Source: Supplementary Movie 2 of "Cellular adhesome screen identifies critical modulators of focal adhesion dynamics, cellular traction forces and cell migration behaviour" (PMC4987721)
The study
The authors use siRNA to knock down adhesion- and cytoskeleton-related genes in human MCF7 breast cancer cells, and test what these genes do in cell-matrix adhesions, cell migration and traction forces.

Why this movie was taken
It belongs to a set of five live migration movies, one mock control and four knockdowns. According to the supplement's list, this one is the knockdown of HIPK3, a protein kinase. The cells are MCF7 overexpressing the IGF1 receptor (MCF7-IGF1R), plated on collagen-coated glass, serum-starved and given IGF1 (100 ng/ml). Single panel, grey differential interference contrast (DIC) with a 20x objective; no fluorescent marker is shown. The printed clock runs from 00:00 to 08:03, most likely hours:minutes, about 7 min per frame. The methods describe 3 h of imaging before IGF1 and 7 h after, at 10 to 14 min intervals, so it is unsure when IGF1 was added relative to this clock. No scale bar; the stated camera pixel is 0.64 µm, if the movie was not rescaled.

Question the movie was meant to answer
How do IGF1-stimulated cells with HIPK3 knocked down behave over several hours, in shape, contacts and movement?

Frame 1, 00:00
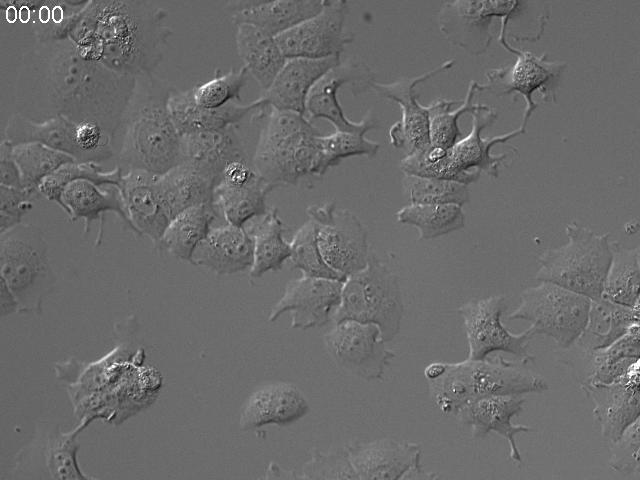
These are MCF7 breast cancer cells, an epithelial line that holds together through E-cadherin junctions and grips collagen through integrin adhesions. To move, a cell pushes out an actin-driven lamellipodium, anchors it with new adhesions, and uses myosin contraction to release and pull in its rear. In other work, IGF1 drives lamellipodia in MDA-MB-231 cells, with PI3K and Rac1 involved, whereas ordinary MCF7 cells did not activate Rac1 or form lamellipodia in response (PMC3180068), so any response here may depend on the overexpressed receptor. The experiment asks whether losing HIPK3, a largely nuclear kinase of a family tied to transcription (PMC8595372), alters this cycle; one knockdown field alone cannot settle that.

At the start, most cells sit in cohesive islands and chains, flattened, with tight borders between neighbours and ragged, thin margins where they face bare collagen. One isolated cell already looks polarised: a smooth convex edge opposite a concave one, with short strands just outside it that are probably retraction fibres, suggesting it is heading toward its convex side. Others extend long, thin, branched processes, some linking separated cells, which probably mark rears or contacts that contract without detaching cleanly. A few compact, granular, refractile bodies are probably dying or dead cells, though mitotic rounding is possible for some. Whether IGF1 is already present is unknown, and a still cannot show speed.

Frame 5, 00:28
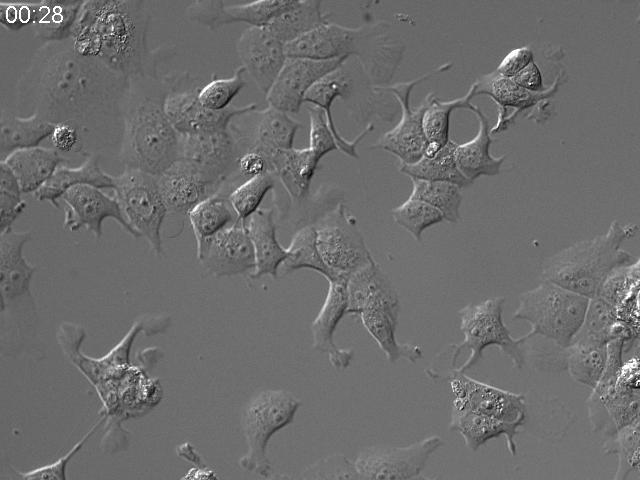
The cells are now protruding and contracting at once, and the contraction does most of the reshaping. Along the lower end of the central chain, broad lamellae have collapsed into stalks with small ruffled tips, separated by smooth concave edges. Such arcs typically form when cortical actomyosin tension pulls the margin in between the few adhesions that still hold. Tension also acts between cells: two rounded cells have been drawn in along a tether to join a third, whose long process to the neighbouring cluster then broke, and in the lower right group a broad contact has thinned to a strand. The rounded pair could instead be recent daughters, but no division was seen.

Protrusion continues elsewhere, as a thin, flat fan has spread from the upper island over bare collagen, consistent with Rac-driven actin assembly. The isolated cell corrects my earlier guess: its body barely moved, and it extended a long process from its concave side. Flat cells in the mock-control movie contract over their first half hour too, so this burst is not specific to HIPK3 loss. Its onset at clock zero fits a recent IGF1 addition, which is a guess.

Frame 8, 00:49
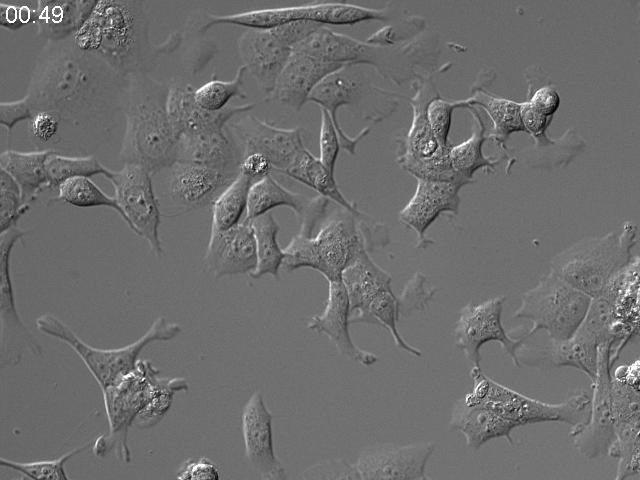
The cells are redirecting their protrusions rather than travelling steadily, and thin lamellae lead while cell bodies lag. In the lower right pair, a barely visible sheet first spread over bare collagen; cytoplasm then filled it, giving a long arm that reaches the large cluster. Such a sheet is probably Rac-driven actin, later thickened by tension between adhesions at both ends.

Elsewhere, loss of side lamellae turns flattened cells into spindles, as along the top of the upper island. The isolated cell's broad convex edge has collapsed to a point, further evidence that this was not a stable front. Along the central chain, one tip thinned to a tail as a fresh fan spread from its flank, so protrusion and contraction compete within the same group.

The rounded pair has swung outward in line with its partner, and a thin lamella now spreads beside it, suggesting partial re-attachment. Strands bridge this group to the neighbouring cluster, so the break I reported was incomplete or brief.

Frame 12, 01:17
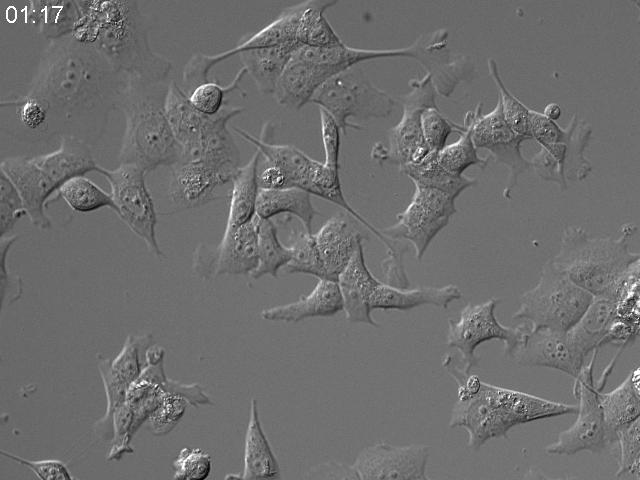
Some cells now change direction by building a new front before giving up the old one. At the lower end of the central chain, both cells first spread thin lamellae from their flanks; these thickened into opposing arms, and the former tails were drawn in only afterwards. New adhesions probably took the load, letting myosin pull in the old end. The arms grew gradually, whereas the branched cell at lower left lost both long arms within about one frame interval and collapsed onto its group, as if adhesions under tension had suddenly failed.

In the upper island, the spindle folded in against its neighbours, while the fan on the far side narrowed to a stalk with a small spread tip.

The rounded cell material beside the right-hand cluster flattened into the chain, which supports re-attachment and makes death unlikely for most of it; one small sphere remains, perhaps a bleb or debris. The gap inside that cluster shrank as its cells drew together, so cohesion persists despite active protrusion.

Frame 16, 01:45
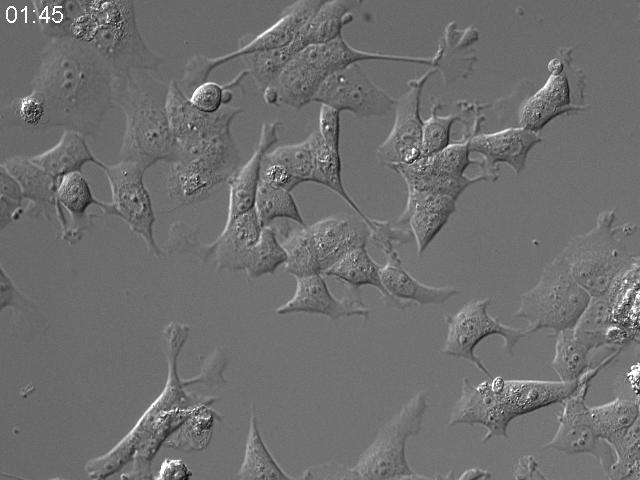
The right-hand cluster is stretching at a junction that still holds. Its outer cells first lost their upward process and much of the broad lower lamella, pulling into a compact bar within about one frame interval. A thin sheet then appeared above the outermost cell body, which swung up and outward over the next 20 min, leaving only a narrow neck to its neighbour. Protrusive traction and cortical contraction probably combined here, while cadherin-based adhesion resisted separation. The gap I reported shrinking vanished through this rearrangement, so it is not simple evidence of tighter cohesion. The small sphere travelled with the cell, making loose debris less likely.

The collapsed lower-left group recovered, re-extending opposing arms into a long spindle, so its contraction was reversible. At the lower edge, a flat cell spread a faint sheet that cytoplasm then filled, repeating the lamella-first sequence. In the central chain, a nucleated cell body now occupies the base of the right arm, so that protrusion is followed by some real cell-body advance.

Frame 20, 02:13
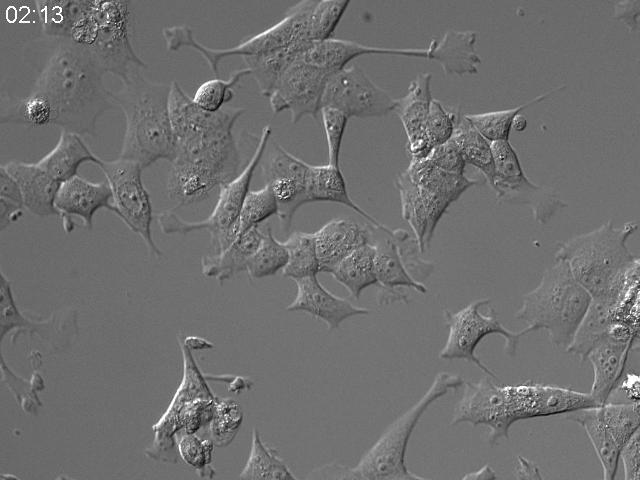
The right-hand cluster's stretched junction holds, and its outer cells fold back toward the group instead of leaving. The outermost "cell" I described is really two: first rounded in a row, then spread again within about 15 min, the end cell as a triangle with taut concave edges and its neighbour elongating behind a new faint lamella. A thin strand left pointing outward is probably a retraction fibre. Failing matrix grip, cortical contraction and persistent cadherin adhesion together would explain this recoil, though DIC cannot rank them.

The lower-left group collapses a second time. Its long lower arm narrows, then is lost within about one frame interval, while one fan shrinks to a beaded stalk. A nearby refractile body comes up against the group, perhaps pulled in by tension.

Elsewhere, fresh lamellae become arms on the central chain's left and upper island's left. The lower-edge cell's sheet becomes a thick process reaching its neighbour, so protrusive capacity persists while net travel remains small.

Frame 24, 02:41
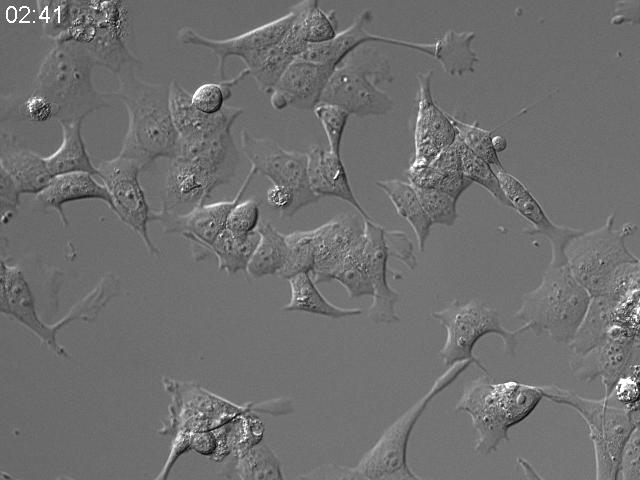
The right-hand cluster is forming a new cell bridge. The outer cell that was elongating behind its faint lamella narrows into a spindle, and its front reaches the large island below by about 02:41. This corrects my reading that both outer cells were folding back: only the end cell pulls in, leaving a retraction fibre. The bridge shows contact, not a mature cadherin junction.

The lower-left group recovers again. Within one frame interval its tall process is lost and the body becomes a taut bar; over the next 20 min it flattens, spreading a broad margin and a separate thin fan. Such repeated recovery argues against irreversible adhesion loss, and probably reflects alternating myosin-driven contraction and actin-driven spreading.

In the lower right, the long cell shortens into a compact body over about 15 min, yet a thin strand still holds its neighbour. On the central chain, a tall process thins to a thread as the adjacent cell rounds, from contraction or possibly mitotic entry; no division is visible.

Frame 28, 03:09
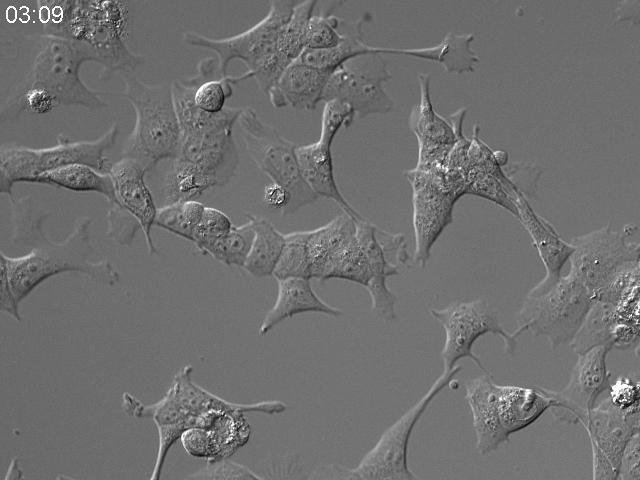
The cells are now giving up tethers, and the cell bodies that lose them swing toward the grip that remains. On the central chain, the thread from the tall process let go of its neighbour by about 02:55, leaving a small bulb at its end, and was gone by 03:02. Its owner then rounded up against the cell already rounded, as expected if stored tension recoiled. No division followed, so mitotic entry looks less likely. The left-edge cell lost its lower tail within about one frame interval and realigned along its remaining arm, later spreading a thin lamella from its upper side.

Below the chain, the cell built a new arm opposite its old one, which only shortened. In the right-hand cluster, the lower lobe lost its sideways point and became a downward spindle. The bridging cell's bulk shifted toward the large island, so this contact now supports real advance rather than mere touching. The lower-left group has extended narrow arms while compact, granular cells gather at its flank, possibly dying.

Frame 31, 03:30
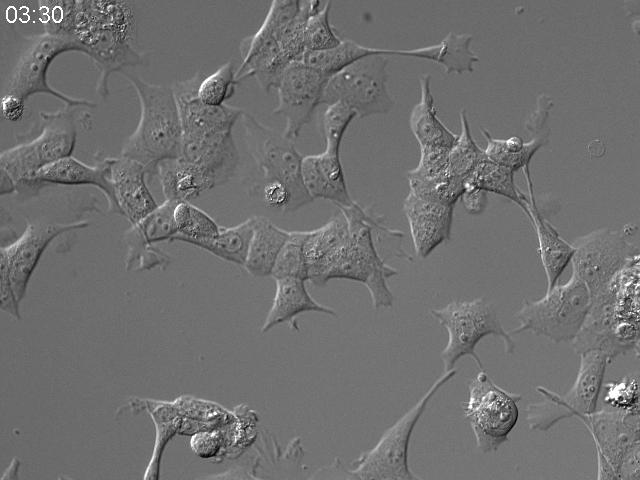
The cells are now dropping connections under tension, and those that let go recoil quickly. In the lower right, the strand that held the compact cell to its neighbour parted between 03:16 and 03:23. Within that interval the released cell shrank from a spread triangle to a rounded body fringed with probable retraction fibres, still tied to the stellate cell above. The neighbour kept the free strand and spread a fresh fan beside it, so it stayed protrusive after the break.

In the right-hand cluster, a gap opened beside the bridging cell and its link thinned to fine strands while its body stayed against the large island. It is changing partners, though not yet separated. The outermost cell meanwhile spread a narrow lamella outward again.

The upper island lost its long left arm, and the rounded cell tethered to it became a teardrop along that line of pull. The lower-left group lost its right arm within one frame interval, then flattened into a bar: another collapse, with recovery not yet seen.

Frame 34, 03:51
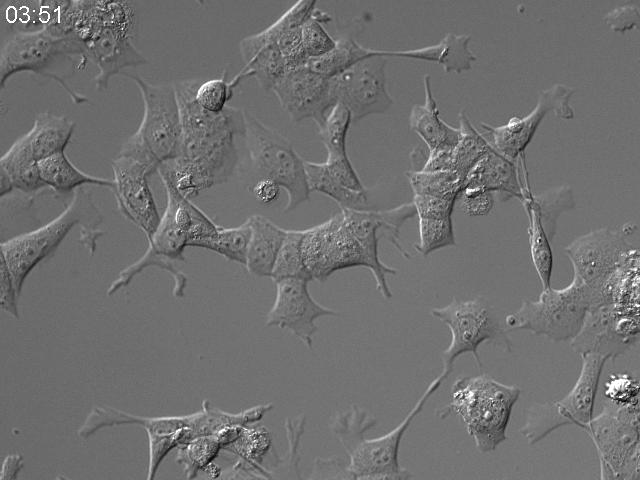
The cells are now rebuilding grip and contacts after the recoils. At the right-hand cluster, the outermost cell fills its narrow lamella with cytoplasm over about 20 min, becoming a long outward arm with a ruffled tip, so it is again pulling away from the group. The central chain's right end extends a ruffled process that meets this cluster's lower lobe by 03:51; whether a cadherin junction forms is not visible.

In the lower right, the compact cell loses its link to the stellate cell by 03:44, then flattens into a polygon, so its rounding was reversible recoil rather than death. Its former neighbour keeps its own fan spread toward it without regaining contact. The lower-edge cell, whose arm has reached the stellate cell, now ends in a taut strand there and spreads a separate fan on its far side, probably myosin-driven contraction alongside local actin assembly.

The lower-left group recovers again, extending opposing arms. The teardrop cell rounds further yet stays tethered; mitotic entry is possible, but no division is seen.

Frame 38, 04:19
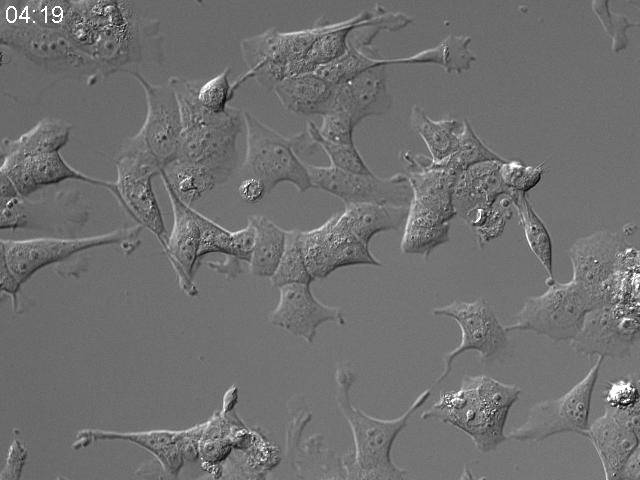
The right-hand cluster again keeps its outermost cell, whose departure fails for a second time. Its outward arm tapers and its ruffled tip shrinks to a small knob over about 15 min, then the arm collapses between 04:12 and 04:19, leaving a rounded body with fine retraction fibres pressed against the group. Grip at the tip probably weakened before actomyosin contraction pulled the cell back along a junction that held.

On the cluster's other side contact grows. The cell below the upper island fills a faint sheet toward the cluster while the neighbouring chain cell withdraws its lower tails, so scattered groups are joining, though junction maturity cannot be judged. The upper island's top cell replaces its upward extension with a long arm along the island's edge, redirecting its protrusion.

In the lower right, the strand between the stellate cell and the lower-edge cell thins and appears to part, without dramatic recoil; the lower-edge cell's fan has condensed into an arm. The tethered round cell regains a teardrop shape, making mitotic entry less likely.

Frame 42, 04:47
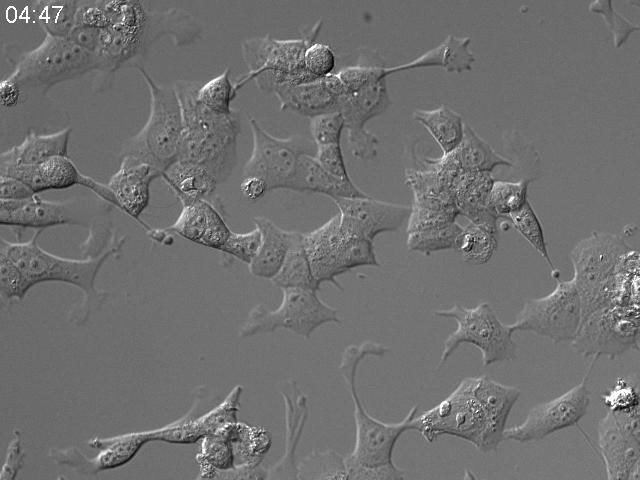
Long arms under tension are now letting go, and cells that lose them round up within about one frame interval. The left group's cell had stretched a thin process past its neighbour to a distant tail. Between 04:40 and 04:47 that tail detached and recoiled to small bulbs, while the cell's body balled up and two cells alongside the process shortened. The shared timing suggests they were mechanically linked, probably through actomyosin tension. In the upper island, the edge arm disappears over the same interval and a smooth sphere appears beside it; recoil is likely, but mitotic entry remains possible.

In the lower-left group, by contrast, a cell body moves out into the left arm and a faint lamella spreads ahead of it, so here protrusion becomes real advance.

The right-hand cluster's outermost cell respreads behind a new faint sheet. In the lower right, the polygonal cell extends a point that meets the lower-edge cell's arm and, on its other side, meets the tip of its former partner, now a spindle whose tether to the large island thins, so partners are swapped again.

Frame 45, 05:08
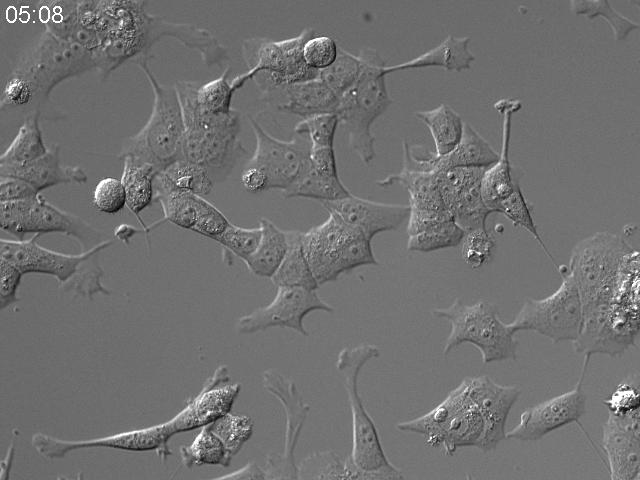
The left group's long-stretched cell has been pulled toward its front and let go of its old group. Within one frame interval after 04:47 its body moved along the thin process and became a smooth sphere beside the granular cell. Although its far tail had already recoiled, the rest of the process was probably still anchored, so contraction dragged the body forward once the rear gave way. The sphere then barely moved. It and the upper island's sphere have stayed round, so mitotic rounding is plausible for both, though neither has divided. Loss of matrix grip alone rounds cells in a very similar way (PMC10165398). Below, a neighbour's arm reaches the bulbs left on the process, while a fresh fan replaces its lower tail.

The right-hand cluster's outermost cell turns its faint sheet into a long arm, which thins to a stalk with a small ruffled tip, as before its earlier failed departure. In the lower-left group, the left arm lengthens but the cell body within it hardly advances. In the lower right, the polygonal cell loses the lower-edge cell's arm by 04:54, and that cell narrows to a spindle, so this contact was short-lived.

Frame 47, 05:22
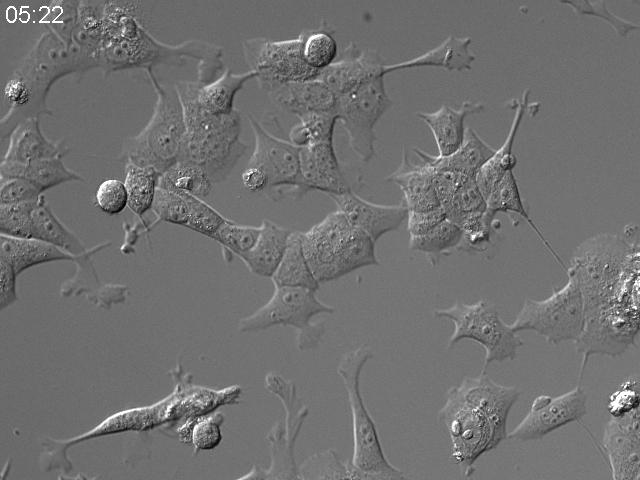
Several cells are now spreading ahead of their bodies, and what happens behind the front differs. In the left group, the fresh fan advanced over bare collagen while the sheet behind it emptied. By 05:22 it hangs on thin stalks and the parent's margin has drawn in, probably because tip adhesions held as cortical tension cleared the base. In the lower-left group, by contrast, the upward process was withdrawn by 05:15 and cytoplasm filled the left arm, so the body's advance has resumed. One of its compact companions rounded into a sphere, whether by detachment, mitotic entry or early death.

The teardrop cell near the upper island flattened into a triangle, making mitosis unlikely, and the upper-left group's lamella now reaches beside it. Both older spheres remain round and undivided.

The right-hand cluster's outermost cell still holds its arm, whose single ruffled tip has split into several small ruffles, so the tip is still protruding. In the lower right, the polygonal cell lost its leftward point within one interval, and a thin strand now links it to the star-shaped cell above.

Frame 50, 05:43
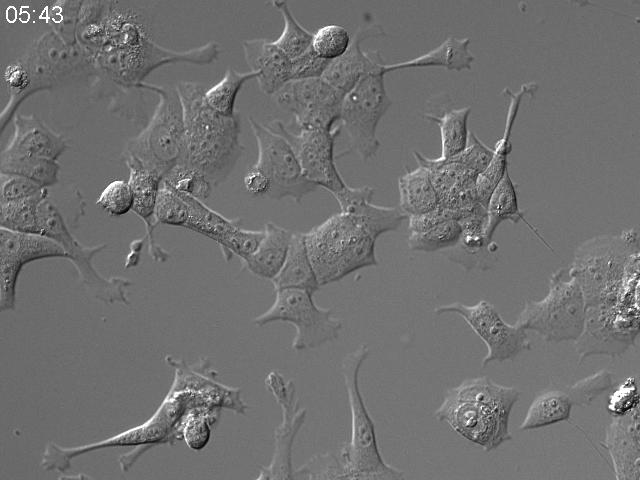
The cells are now turning faint lamellae into load-bearing arms and shedding old links. In the left group, the isolated fan was not abandoned: by 05:43 cytoplasm had refilled the region behind it, making one tapering arm with a ruffled tip. Its distal adhesions probably held throughout. The central chain's lowest cell likewise fills its downward sheet while its side points draw in.

In the lower right, the spindle cell lost its strand to the large island by 05:36 and its contact with the polygonal cell. Its body shortened as a new fan spread opposite, leaving a trailing fibre. The right-hand cluster's tether no longer visibly reaches the large island by 05:43, while its outermost arm still holds.

The lower-left group has opened into a triangle as its left arm thins, so the resumed advance has stalled again. The left sphere now shows a spiky, pointed edge, perhaps re-spreading; the upper island's sphere is slightly oval. Neither has divided, so their identity stays open.

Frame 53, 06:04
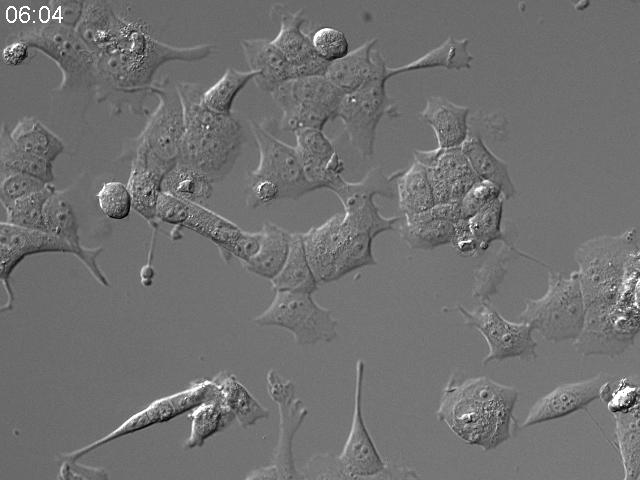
The cells are again losing grip at long, narrow arms while new thin sheets form elsewhere. The right-hand cluster's outermost cell fails to leave for a third time: its arm recoils to small bulbs within one frame interval after 05:43, and the cell ends up rounded against the group. Its neighbours then spread: one flattens along the upper flank, with a faint lamella beyond it by 06:04, and another faint sheet, probably the cluster's, approaches the arm of the stellate cell below.

The left group's refilled arm loses its ruffled tip and becomes a shortening spike by 06:04, so its distal adhesions were less secure than I suggested. Below the upper island, a cell withdraws its process toward the chain and rounds back, probably by actomyosin contraction, though the chain stays linked to an adjacent cell.

The lower-left group drops its upward points and tightens into a bar; its attached sphere becomes pointed, making mitosis unlikely. In the lower right, cytoplasm fills a cell's lamella, drawing its body forward. Both older spheres remain undivided after more than an hour. Detachment or mitotic arrest would explain this, but slow mitosis is not excluded, because a mock-control cell stayed round for about two hours before dividing.

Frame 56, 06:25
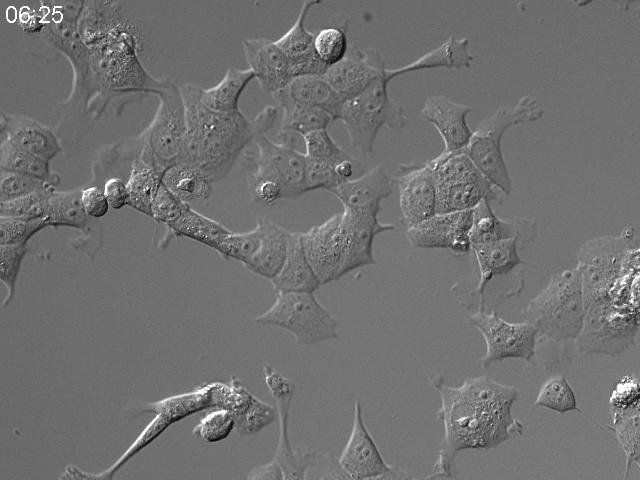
The left group's sphere has divided: it was a single smooth round cell at 06:18, and two smaller round cells sit side by side in its place at 06:25. It had therefore rounded for mitosis. After roughly 90 min round, cytokinesis pinched it in two within one frame interval, presumably by an actomyosin ring not resolved here. Five mock-control cells divided about 50 to 120 min after rounding, so this timing is not unusual. Neither daughter has respread. The left group's cell has reached one of them, after dropping its lower spike and advancing behind a faint sheet, so the pair now bridges two groups. HIPK3 siRNA thus did not block division in this cell, if the knockdown worked in it. The upper island's sphere remains undivided.

Elsewhere the bulbed tether recoiled into the chain by 06:11. The right-hand cluster's faint upper lamella became an arm with a ruffled tip, while its previously rounded outer cell respread and extended a process to the cell below. In the lower right, the spindle cell collapsed into a compact triangle after 06:18, leaving a fine fibre, probably by contraction after lost grip.

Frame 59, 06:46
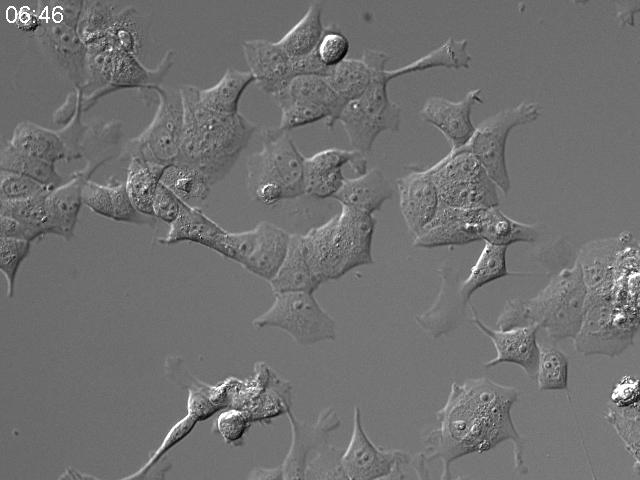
The daughters of the division are re-entering the epithelium while an older link gives way. They were round and pressed together at 06:32, had begun to flatten by 06:39, and by 06:46 lay spread between the left group and the chain, so mitotic exit restored matrix grip within about 20 min. Rebuilt integrin adhesions and a relaxing mitotic cortex probably drive this. HIPK3 knockdown therefore does not prevent post-mitotic spreading here. The upper island's sphere still has not divided.

The neck joining the upper island to the chain thinned by 06:32 and parted by 06:39; its cell recoiled into a rounded lobe, then re-extended sideways, as expected when tension outlasts a junction.

The right-hand cluster's lower cell sent a broad faint sheet over bare collagen, and its body is now stretching toward it. In the lower right, the compact triangular cell left the polygonal cell's side and moved up against the stellate cell, trailing its fibre, so it has joined a different neighbour. The lower-left group withdrew its side spike and joined the adjacent cell's stalk tip.

